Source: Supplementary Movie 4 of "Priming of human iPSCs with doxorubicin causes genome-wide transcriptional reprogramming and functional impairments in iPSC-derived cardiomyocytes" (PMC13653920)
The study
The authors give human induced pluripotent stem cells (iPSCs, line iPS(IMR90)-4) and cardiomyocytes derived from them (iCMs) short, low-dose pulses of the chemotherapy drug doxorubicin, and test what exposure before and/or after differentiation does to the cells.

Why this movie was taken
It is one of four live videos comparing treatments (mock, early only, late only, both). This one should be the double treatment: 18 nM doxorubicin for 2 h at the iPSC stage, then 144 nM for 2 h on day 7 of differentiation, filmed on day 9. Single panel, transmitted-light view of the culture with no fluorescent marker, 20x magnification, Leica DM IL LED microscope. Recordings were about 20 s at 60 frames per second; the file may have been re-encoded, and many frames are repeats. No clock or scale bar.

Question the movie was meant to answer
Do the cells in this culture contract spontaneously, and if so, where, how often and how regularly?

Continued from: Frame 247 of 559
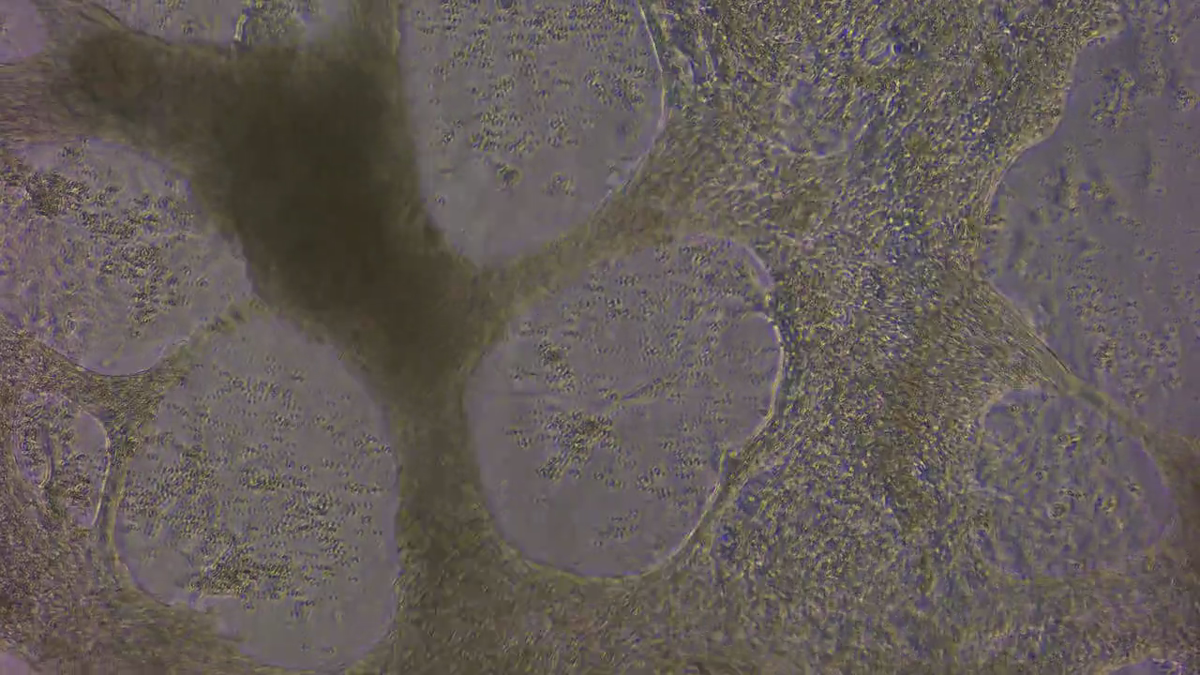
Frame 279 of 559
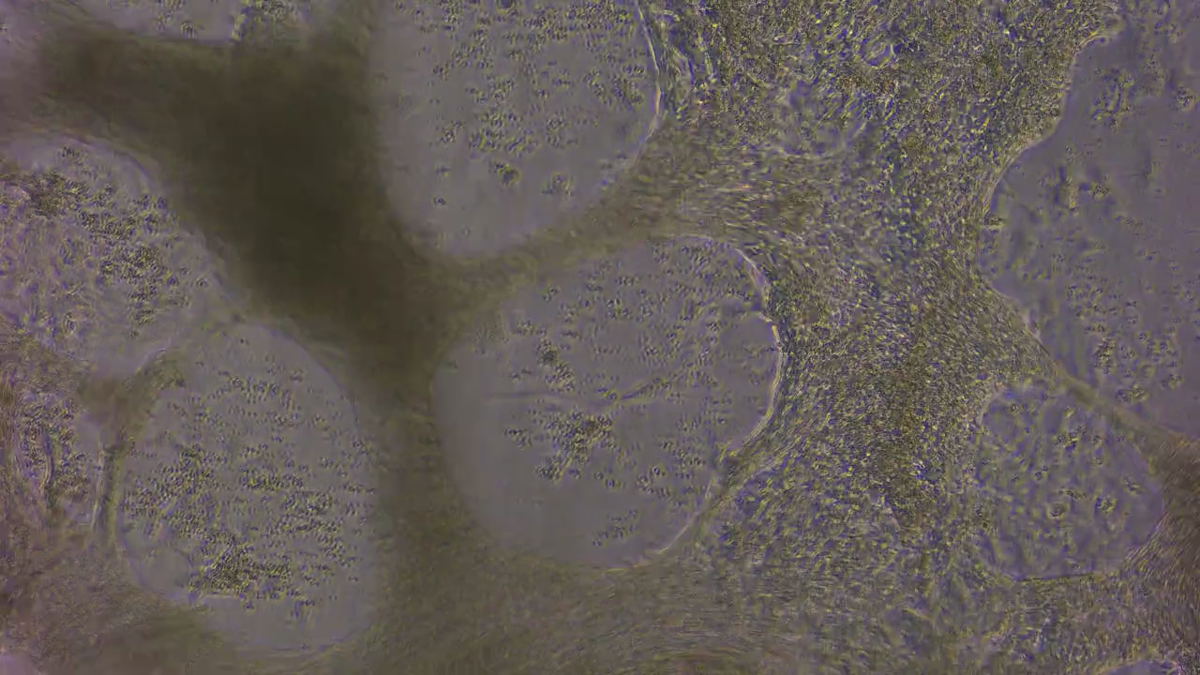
The network relaxes, then goes through another complete two-phase beat. The ridge first drifts toward the dense sheet and its borders sharpen, with the thin bridge behind it sharp and extended, as expected when calcium is cleared and crossbridges detach. This is the true resting position, and the place where it was seen at the end of the last interval was only a stage of late recovery. Tissue beyond the far strand is blurred throughout this rest, so that side was probably already becoming active.

The new beat starts as the sheet shears and the stalk shifts toward it. The ridge follows, blurred, while its bridge to the sheet shortens and thickens. It then swings away, the move falling between two successive pictures, as the thin bridge shortens and tissue beyond the left openings blurs, suggesting later shortening on that side.

The pull comes about 30 frames after the early beat. Because the recording jumped during that beat's recovery, the real interval was probably longer and may match the usual one. An early beat that reset the pacemaker would fit, but the timing is too uncertain to show it.

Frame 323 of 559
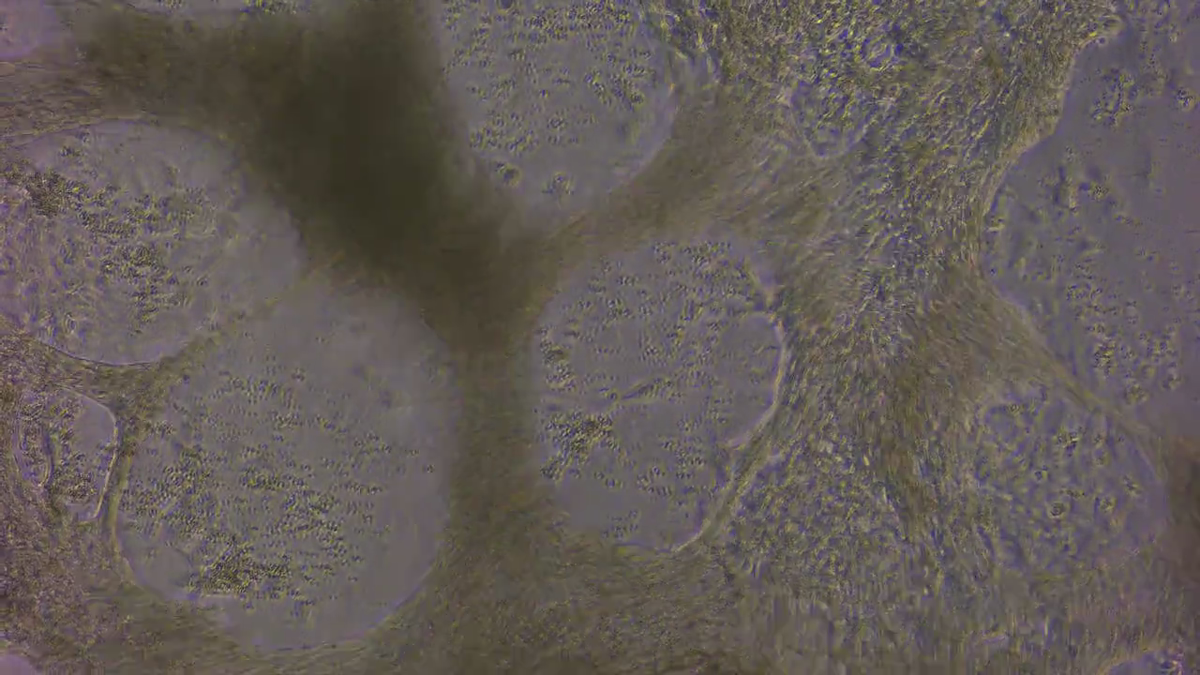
The network relaxes in one smooth movement, rests, then fires its usual beat from the sheet. The ridge lingers away from the dense sheet, then drifts back and slows until its borders and individual surface cells become crisp, as expected when calcium is cleared and tension falls. Nothing interrupts the return this time. Passive rebound should follow similar swings in a similar way, so the uninterrupted return supports reading the earlier full pull before rest as a separate beat.

As the new beat starts, the upper sheet shears into streaks and the far strand blurs while the ridge has shifted only slightly. The ridge is then pulled fully toward the sheet. Tissue beyond the left openings keeps fairly sharp borders as the thin bridge is stretched, so it is probably still relaxed and activated later.

About 48 frames separate the two pulls, every picture between them is held for the usual eight frames, and the full sequence of stages is present. This long interval is therefore a better guide to the culture's rhythm than the short ones around the recording's jumps.

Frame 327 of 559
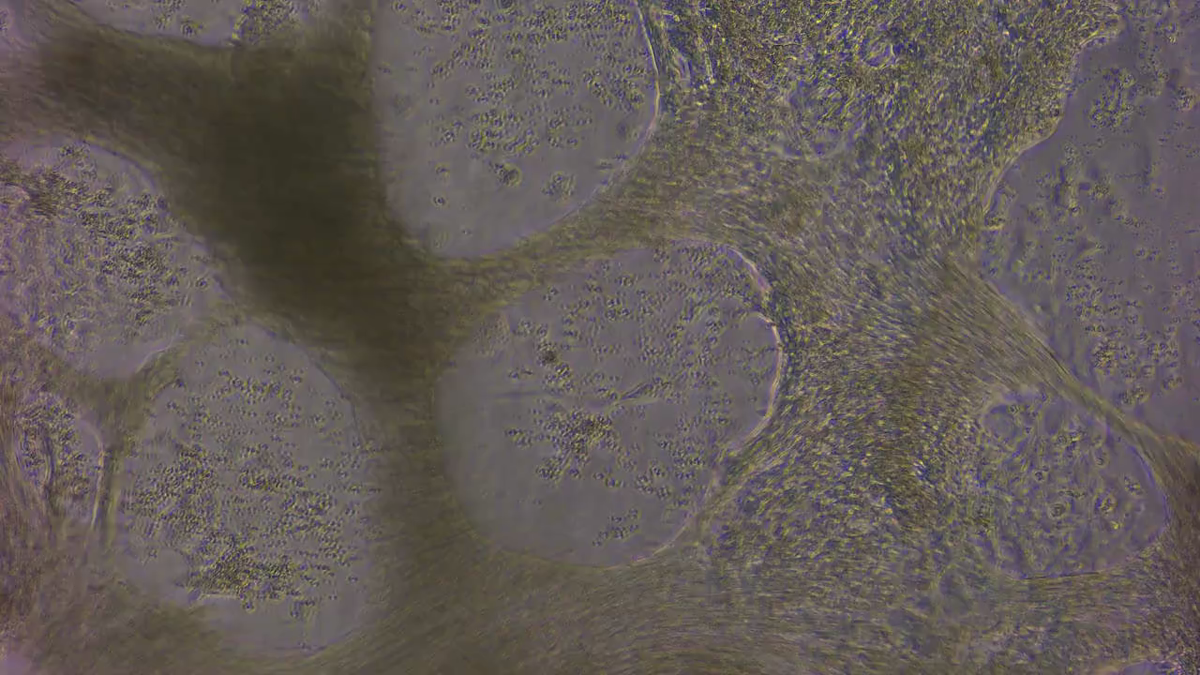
The beat reverses into its second phase, with tension passing from the sheet side to the tissue beyond the ridge. The ridge and stalk swing away from the dense sheet, lengthening and thinning the bridge and widening the central opening, whose folded sheet-side margin is drawn smooth again. The upper sheet regains cell detail, so it is probably relaxing. The far strand only partly recovers and its cells remain streaked, so it is still moving. Meanwhile the tissue beyond the left openings, sharper a moment ago, now blurs. This is the later activation I suspected there, and it supports sheet-to-ridge spread with delay, although recoil of the stretched thin bridge also fits.

The whole swing appears between two successive frames after a repeated picture, so its true speed is lost.

The stalk crosses a strip of dish nearly free of clumps, while neighbouring clumps stay put. It is probably suspended or weakly attached there, and repeated sweeping may keep the strip clear.

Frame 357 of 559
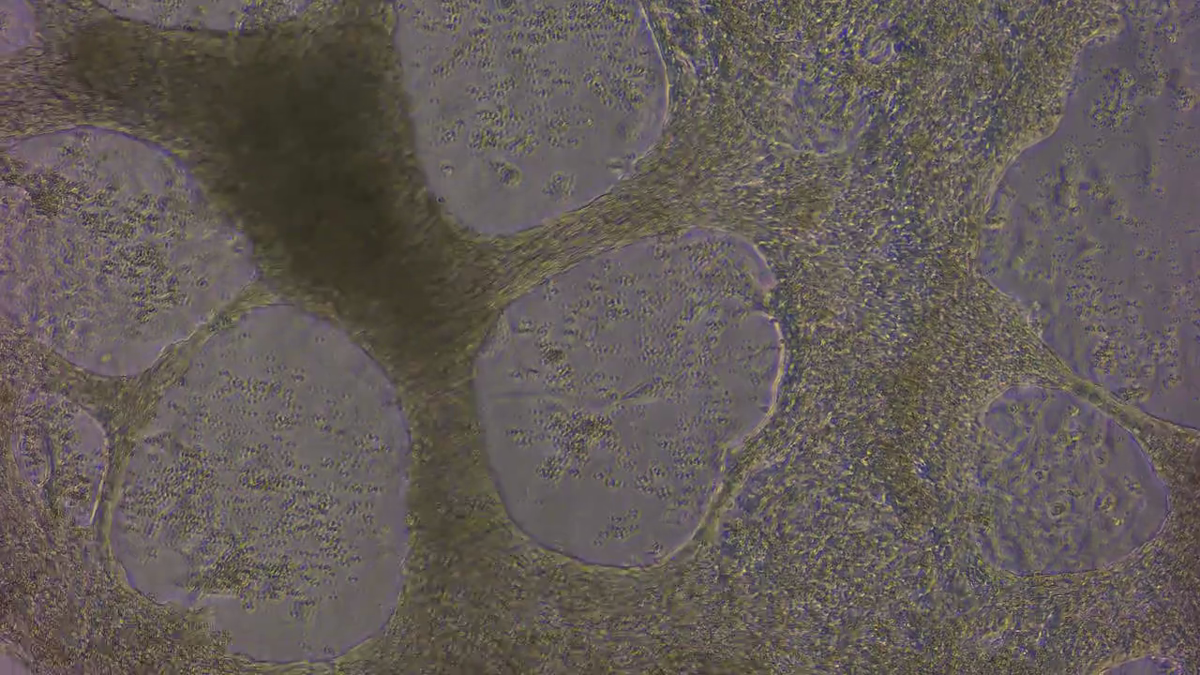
The network relaxes from its second phase to rest, and the muscle seems to let go in roughly the order it was activated. The far strand settles first and is crisp while the root of the bridge in the sheet is still drawn into streaks. The ridge stays displaced and blurred longest, then moves most of the way toward the sheet, creeps a little farther and stops. Slowing like this fits falling force as calcium is cleared and crossbridges detach, with the stretched bridges recoiling. The streaks along the bridge and stalk lie roughly along this return path, so they record motion during exposure as well as tension.

As the ridge settles, the dark tissue beyond the far strand begins to soften again, the sign that preceded some earlier pulls, so the next beat may already be starting there.

Nearly 40 frames have passed since the last full pull with no new one. This is a second successive cycle without an early beat, so premature firing, if real, is occasional.

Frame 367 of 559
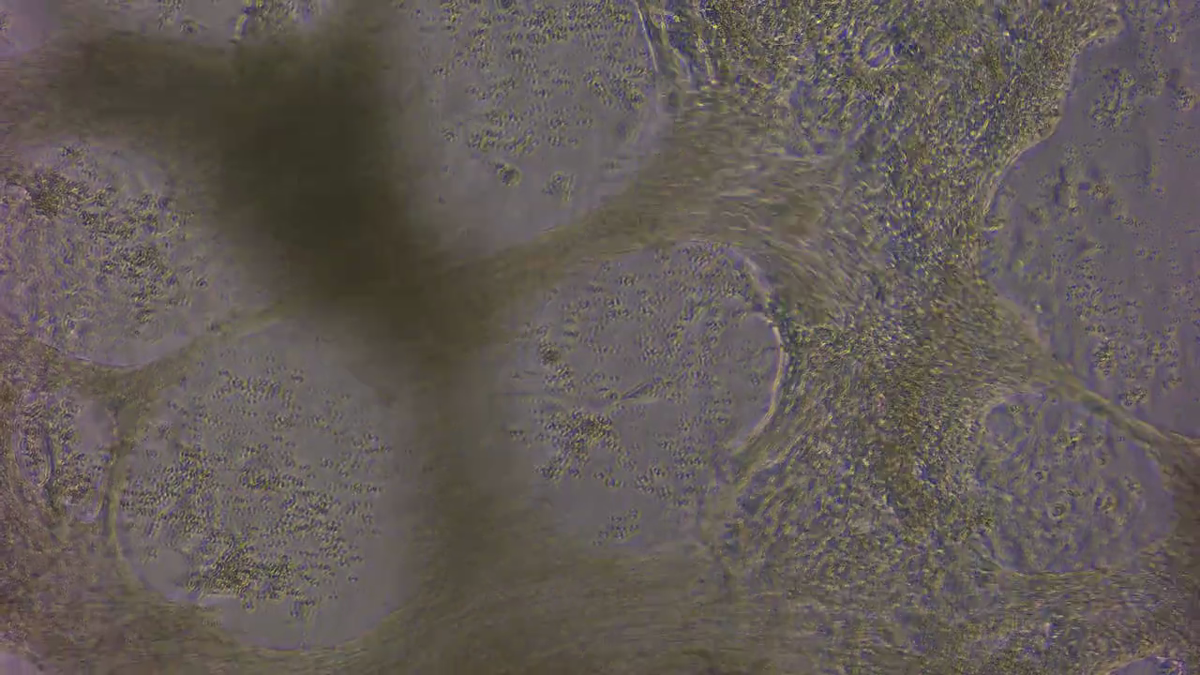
The network fires another complete pull soon after reaching rest and begins its second phase. The ridge is first towed toward the dense sheet as the upper sheet is drawn into streaks, the far strand blurs and the thin bridge behind the ridge is stretched. The ridge then swings back past midway toward rest while much of the upper sheet regains cell detail, the far strand partly recovers and tissue beyond the left openings blurs. Sheet-side muscle is therefore probably relaxing as tissue around or beyond the ridge shortens, the same order as before.

The ridge and stalk are heavily blurred in mid-swing, and the stalk looks about a third wider than at rest. A smear across its path is what a moving strand leaves during one exposure, so most of this blur is probably motion and need not mean that the ridge thickens or lifts by its own contraction.

This pull follows the last by about 40 frames, compared with about 48 before it. With pictures held for eight frames that difference is a single picture, so it is not evidence of an uneven rhythm.

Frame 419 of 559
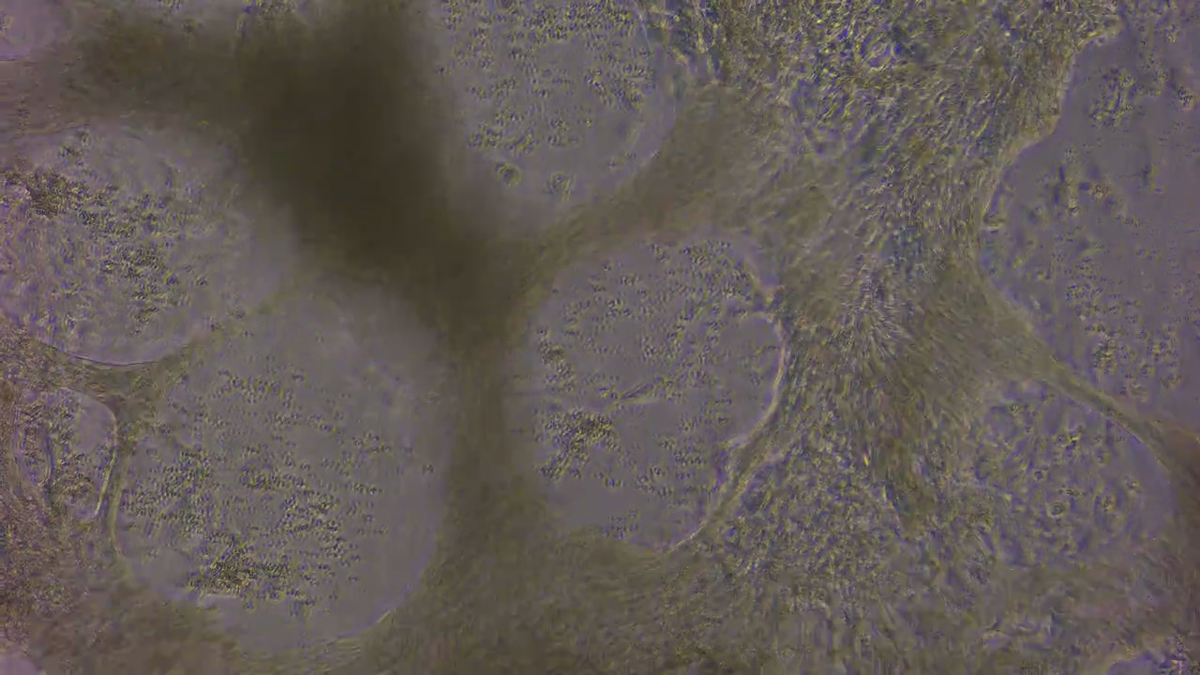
The network finishes its swing, relaxes, rests, and then fires its usual beat from the sheet side. The ridge travels on away from the dense sheet, drifts back as the streaked bridge regains cell detail, and then lies still with crisp borders for two pictures, as expected when calcium is low and crossbridges are detached.

In the new beat, the sheet shears and the ridge blurs before most of its sideways travel. The ridge is then fully towed over, stretching the thin bridge behind it. The far strand's root darkens and loses detail while nearby sheet cells streak, so muscle there is probably shortening. Borders beyond the left openings remain clearer than during the reversals, consistent with later activation.

The ridge blurs heavily during this tow as well as during swings away, so strong blur follows movement in either direction and does not mark contraction of the ridge itself.

This pull comes roughly 50 to 55 frames after the last, with no extra beat and no jump in the recording, against about 40 before. Spacing may thus vary a little, but eight-frame holds account for much of the difference.

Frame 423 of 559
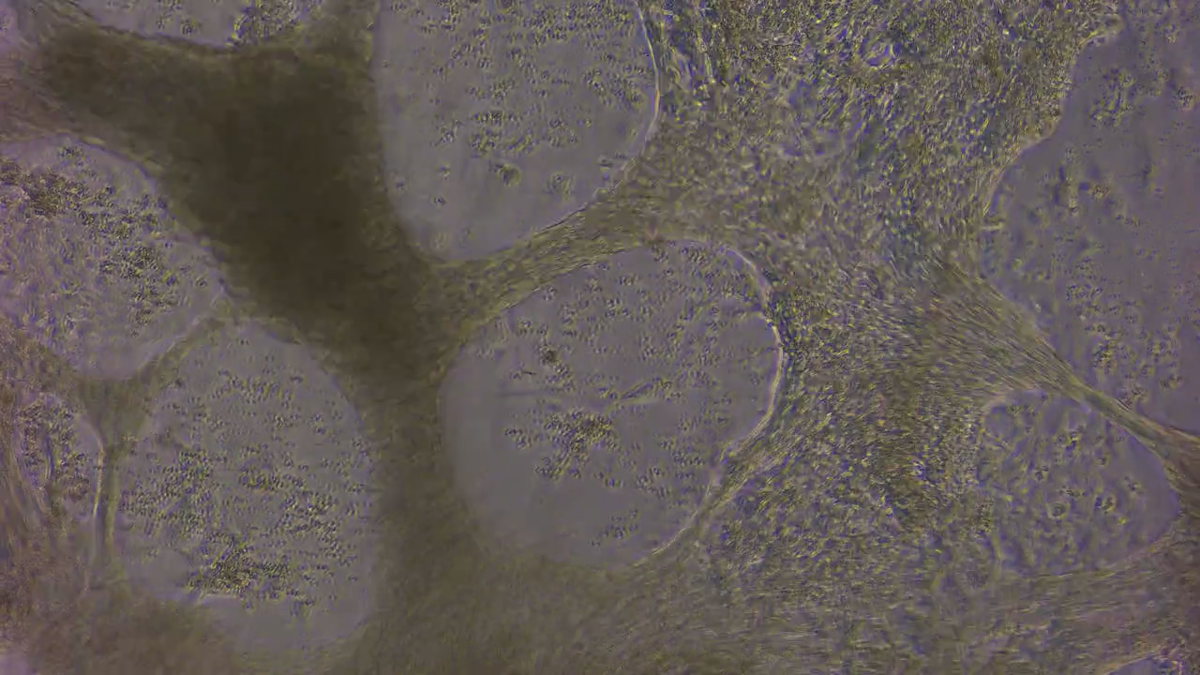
The beat passes into its second phase, and the sheet side lets go as the ridge swings away. The ridge and stalk leave the dense sheet, the bridge between them lengthens, and the upper sheet regains cell detail, so force in the sheet-side muscle is probably falling as calcium is cleared there. The far strand recovers only partly, its cells still streaked along its length, so it is not yet at rest. The thin bridge shortens and tissue beyond the left openings streaks, so later contraction there probably adds pull, alongside recoil. The ridge passes its resting place, which release by the sheet alone would not cause.

The central opening's sheet-side margin, folded during the tow, becomes a smooth arc. It evidently buckles when neighbouring muscle shortens and is pulled taut again afterward.

The ridge is fairly crisp although fully displaced, as in an earlier swing. It is probably near its turning point, where it moves least during the exposure. The large step falls between successive frames after repeated pictures, so its true speed is unknown, and so is whether sheet or ridge moved first within it.

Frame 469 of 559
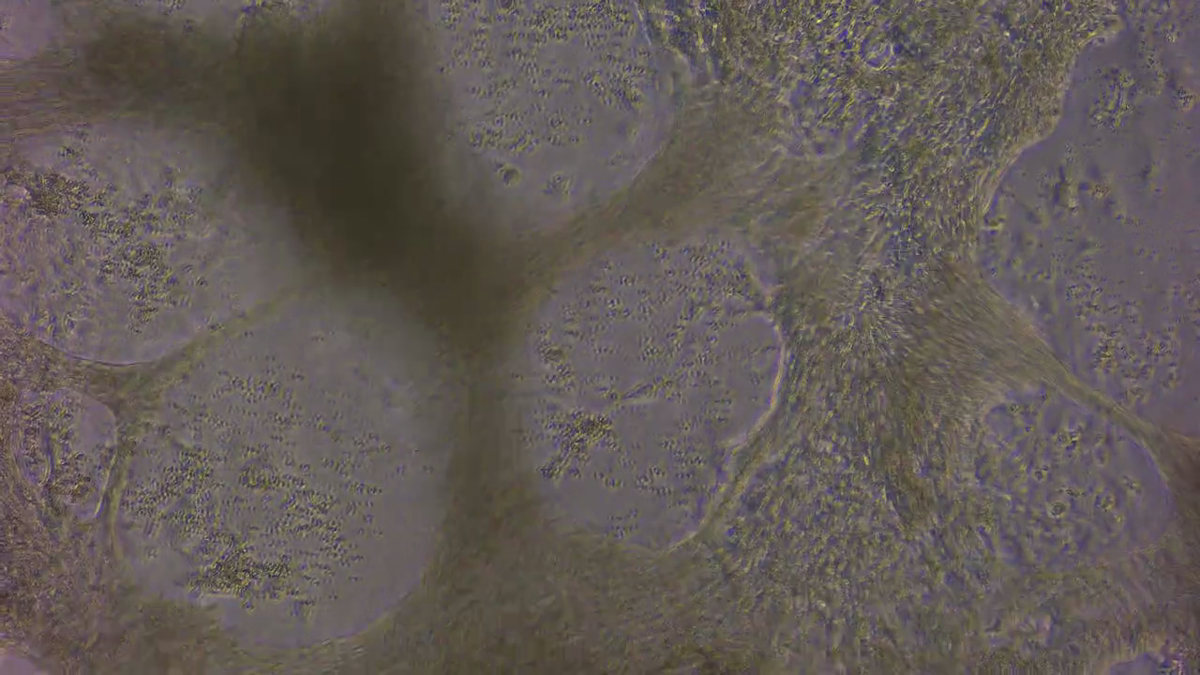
The network relaxes, rests, and fires its usual beat again from the sheet side. First, the ridge begins its return from the displaced position, blurred as it moves, while its bridge is drawn into streaks and the far strand is already crisp. It then eases back to rest and regains cell detail, as expected when calcium is cleared. The strand settling before the ridge again suggests that activity ends earlier on the far side.

In the new beat, the upper sheet streaks and the far strand blurs while the ridge has made only part of its travel. By the ridge's full pull, the far strand shows faint lines along its length but little cell detail, so it is probably still moving along its own axis. The central opening's sheet-side margin folds again, confirming that it buckles with each pull, and borders beyond the left openings remain clearer than in the reversals.

This pull follows the last by about 48 frames with every stage of the cycle present, close to the previous interval. Where the recording runs without jumps, the rhythm looks fairly steady, to within the eight-frame holds.

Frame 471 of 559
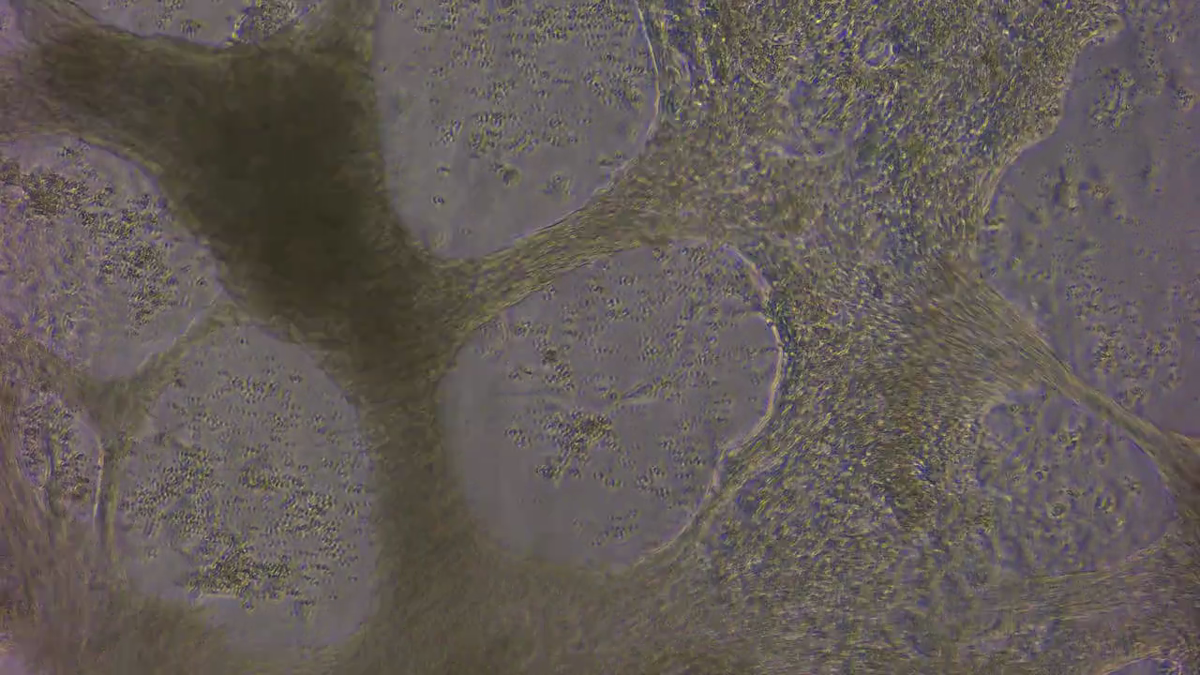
The beat passes into its second phase, and the load shifts from the sheet-side muscle to tissue beyond the ridge. The ridge and stalk swing away from the dense sheet, the bridge between them lengthens and regains cell texture, and the sheet's folded margins at the central and upper openings become smooth arcs again. Shortening there has probably ended as calcium is cleared. The far strand is still streaked and has regained only a little detail, so it has not yet come to rest.

Meanwhile, the thin bridge behind the ridge shortens and tissue beyond the left openings streaks and blurs, as in earlier reversals. Later contraction there, plus recoil of the stretched bridge, remains the best reading, and the repetition supports a stable activation route.

The ridge drops from heavy blur to fairly crisp at the far end of its swing, as expected if it slows there before turning back. Lifting during the tow could add to the earlier blur, but is not shown. The swing follows a near-identical frame, so its speed cannot be judged.

